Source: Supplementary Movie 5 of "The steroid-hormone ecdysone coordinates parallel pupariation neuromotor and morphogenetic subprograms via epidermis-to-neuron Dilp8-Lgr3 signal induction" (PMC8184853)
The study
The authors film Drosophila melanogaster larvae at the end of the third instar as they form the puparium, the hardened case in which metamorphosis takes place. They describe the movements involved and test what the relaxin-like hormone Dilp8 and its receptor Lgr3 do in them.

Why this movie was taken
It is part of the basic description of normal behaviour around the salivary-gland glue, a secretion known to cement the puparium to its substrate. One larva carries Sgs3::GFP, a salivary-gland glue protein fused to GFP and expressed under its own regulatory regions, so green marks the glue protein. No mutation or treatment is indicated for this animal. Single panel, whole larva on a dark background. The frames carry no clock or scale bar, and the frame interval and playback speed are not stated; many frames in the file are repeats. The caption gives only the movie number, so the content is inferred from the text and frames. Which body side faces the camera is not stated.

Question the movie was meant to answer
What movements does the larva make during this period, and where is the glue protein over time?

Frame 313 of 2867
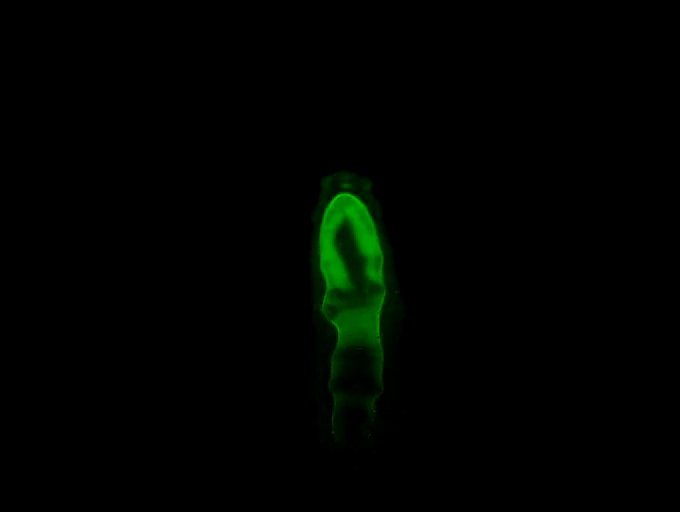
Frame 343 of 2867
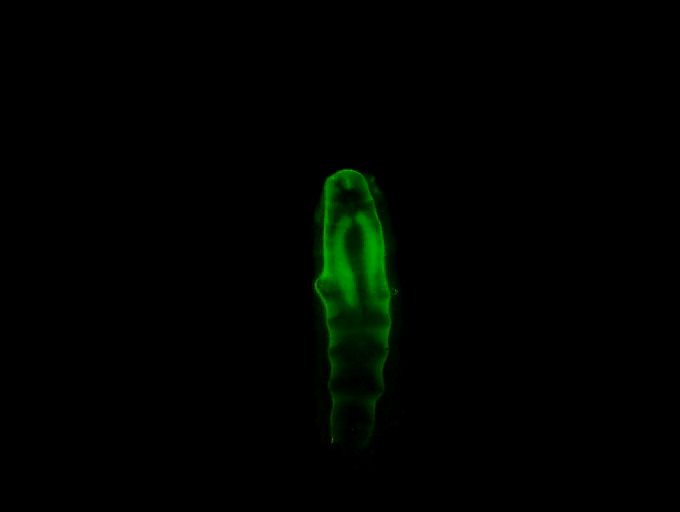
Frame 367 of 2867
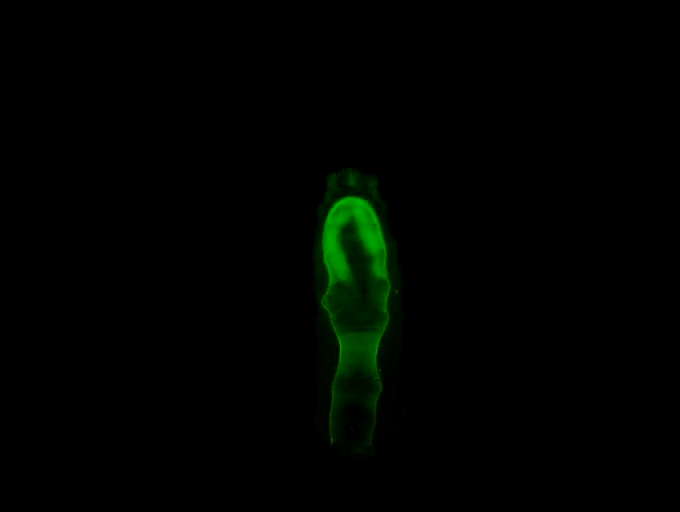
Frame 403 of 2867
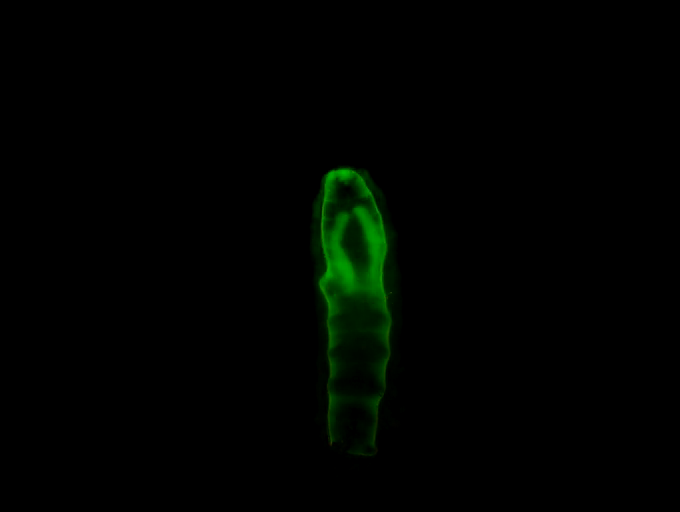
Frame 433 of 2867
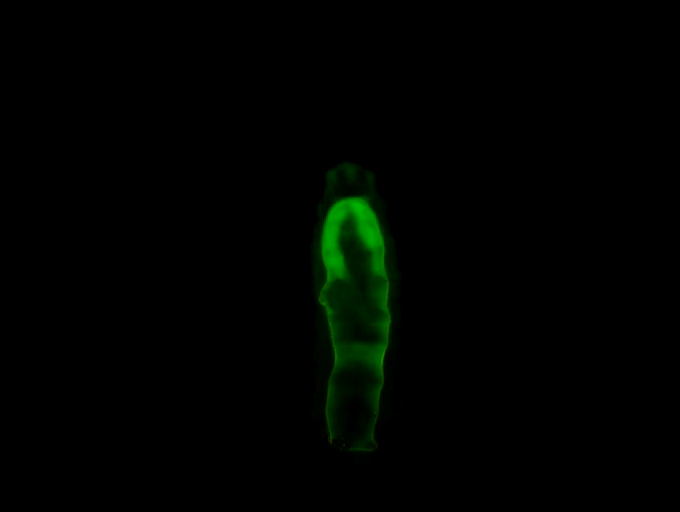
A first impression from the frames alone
Tailward waves change form: the deep waist is lost as net creep begins. Seen: at 313, 367, 408-433 and 489 each wave is a narrow, bright, glue-filled waist. By 571 the waist is shallow, and around 652, 733 and 815 the passing wave mainly smooths the scallops or adds fine transverse lines with little narrowing. Tail stepping is small at 426 and larger later. Inference: early waves may lift segments and pump glue, later waves may shorten segments that slide in contact. That could be two functional modes (spreading, then repositioning) within what looks like one rhythm.

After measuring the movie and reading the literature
Glue-spreading waves lose their waist as glue spreads
As one fly larva spreads its glue before metamorphosis, the first three measured waves down its trunk pinch the glue patch by 22-30% and the next six by only 7-13%; a second larva also loses its waists, but it crawls fastest while they are still deep, so a switch from spreading to repositioning is not supported.

Three tests that the mechanism needs could not be run: a side view of segment lift, larvae doing the behavior without glue, and many animals. What follows is one animal measured wave by wave and one supporting animal.

During pupariation a Drosophila larva expels glue and spreads it along its belly with peristaltic waves. The first reader saw early waves form a narrow bright waist that later waves lack, and suggested a change from spreading to repositioning.

The change of form is real in this movie. Taking the maximum over each complete wave, the glue outline narrows by 22-30% in 3 of 3 waves from 301 to 441 and by 7-13% in 6 of 6 waves after that. Peak brightness 90-110 px from the tail falls from 62-72 in waves B and C to 13-15 in the last three. Consecutive frames agree. The trend is not strictly monotonic, and four threshold fits were discarded as dropouts.

In 2 of 3 early waves what narrows is the glue, not the animal: the faint body outline stays within 3-4 px while the glue loses 15-17 px. The third wave (491) fails at a higher cut-off. Arching of the ventral wall off the glass is the natural reading, but untested.

The functional story is weaker. Tail steps do grow from 3.5 to 17 px as waists shrink, though the last wave steps only 2.5 px, and the front was advancing throughout. The tail begins to step once waves reach it. In Movie 6, with glue and muscle-calcium reporters, waists seen at 1857-1937 fade afterwards, so loss of form repeats in 1 of 1 testable movie. But its tail moves at 0.62-0.82 px/frame during deep waists, 0.27-0.29 when shallow, then stops. Coincidence with the start of creep repeats in 0 of 1.

Movie 6 numbers are imperfect: film minima widen with time at 100 and 140 px from the tail, but at 120 px the first window is no narrower than late ones. Calcium is mixed too: rim amplitude holds at two positions and falls at a third. Weaker contraction is therefore a serious rival (about 32%) to glue filling under an unchanged rhythm (about 50%); two modes get about 10%.

The paper reports 11-12 waves, each spreading glue, and forward travel of half a body length; Fig. 5b includes narrowed outlines. No declining waist was found in the passages read, in supplements by keyword, or in two glue papers opened. What remains new is a modest detail of the glue footprint.

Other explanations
1. Wave strength simply declines, about 32%. For: calcium bands look weaker late in Movies 3 and 6 (by eye); Movie 6 rim amplitude at 80 px falls from 22.5 to 6-9 and central amplitude falls. Against: rim amplitude holds at 120 and 150 px to 2030; main-movie tail steps grow through wave G. Not excluded.
2. Two functional modes, spreading then repositioning (first reader), about 10%. For: main-movie tail steps grow from 3.5 to 17 px as waists shrink; Movie 6 still creeps at 0.27-0.29 px/frame while waists are shallow. Against: Movie 6 tail speed is 0.62, 0.67, 0.82 px/frame during deep waists, then 0.29, 0.27, 0.0; the main-movie front advances during deep waists; wave I has a shallow waist and a small step.
3. Different wave phases sampled, under 3%: rejected by whole-wave maxima.
4. Bleaching, focus or thresholding, about 5%: tail-zone brightness rises, bands stay sharp and non-dropout thresholds agree; the dim body outline is limited by compression and cut-off.
5. Longitudinal versus transverse muscles: cannot tell, muscles not resolved.

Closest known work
Nearest: PMC8184853 (source; opened by passages): same movie, same waves, glue spreading and forward movement. What is left as new is only the wave-by-wave drop in pinching and brightness of the glue footprint, and the tail-step comparison in two animals. PMC9409817 (review; opened by passages): repeats that account; movements make glue wet the body and enter cuticle folds; dried glue is about 0 micrometres at mid-contact and up to 20 at the edges; no loss of waist. PMC11059401 (opened by passages): 4-10 doses of glue, repeated fast peristalsis, cuticle fingerprint in the glue, rapid hardening; no wave-by-wave footprint. PMC6636753, PMC9958210, PMC10409504 (search result only, not opened): larval crawling mechanics, slipping and wave control.

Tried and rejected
Wave-phase bias (rejected). Whole-body constriction (rejected for 2 of 3 early waves; the third depends on cut-off). Bleaching (rejected). Thresholds 22 and 30 near the tail (4 dropouts discarded). Automatic film edges in Movie 6 (wide values unreliable; one of the three trunk positions examined does not separate the first window). Movies 3, 7, 8 for waist depth (no visible film). Creep timing as evidence for two modes (contradicted by Movie 6).

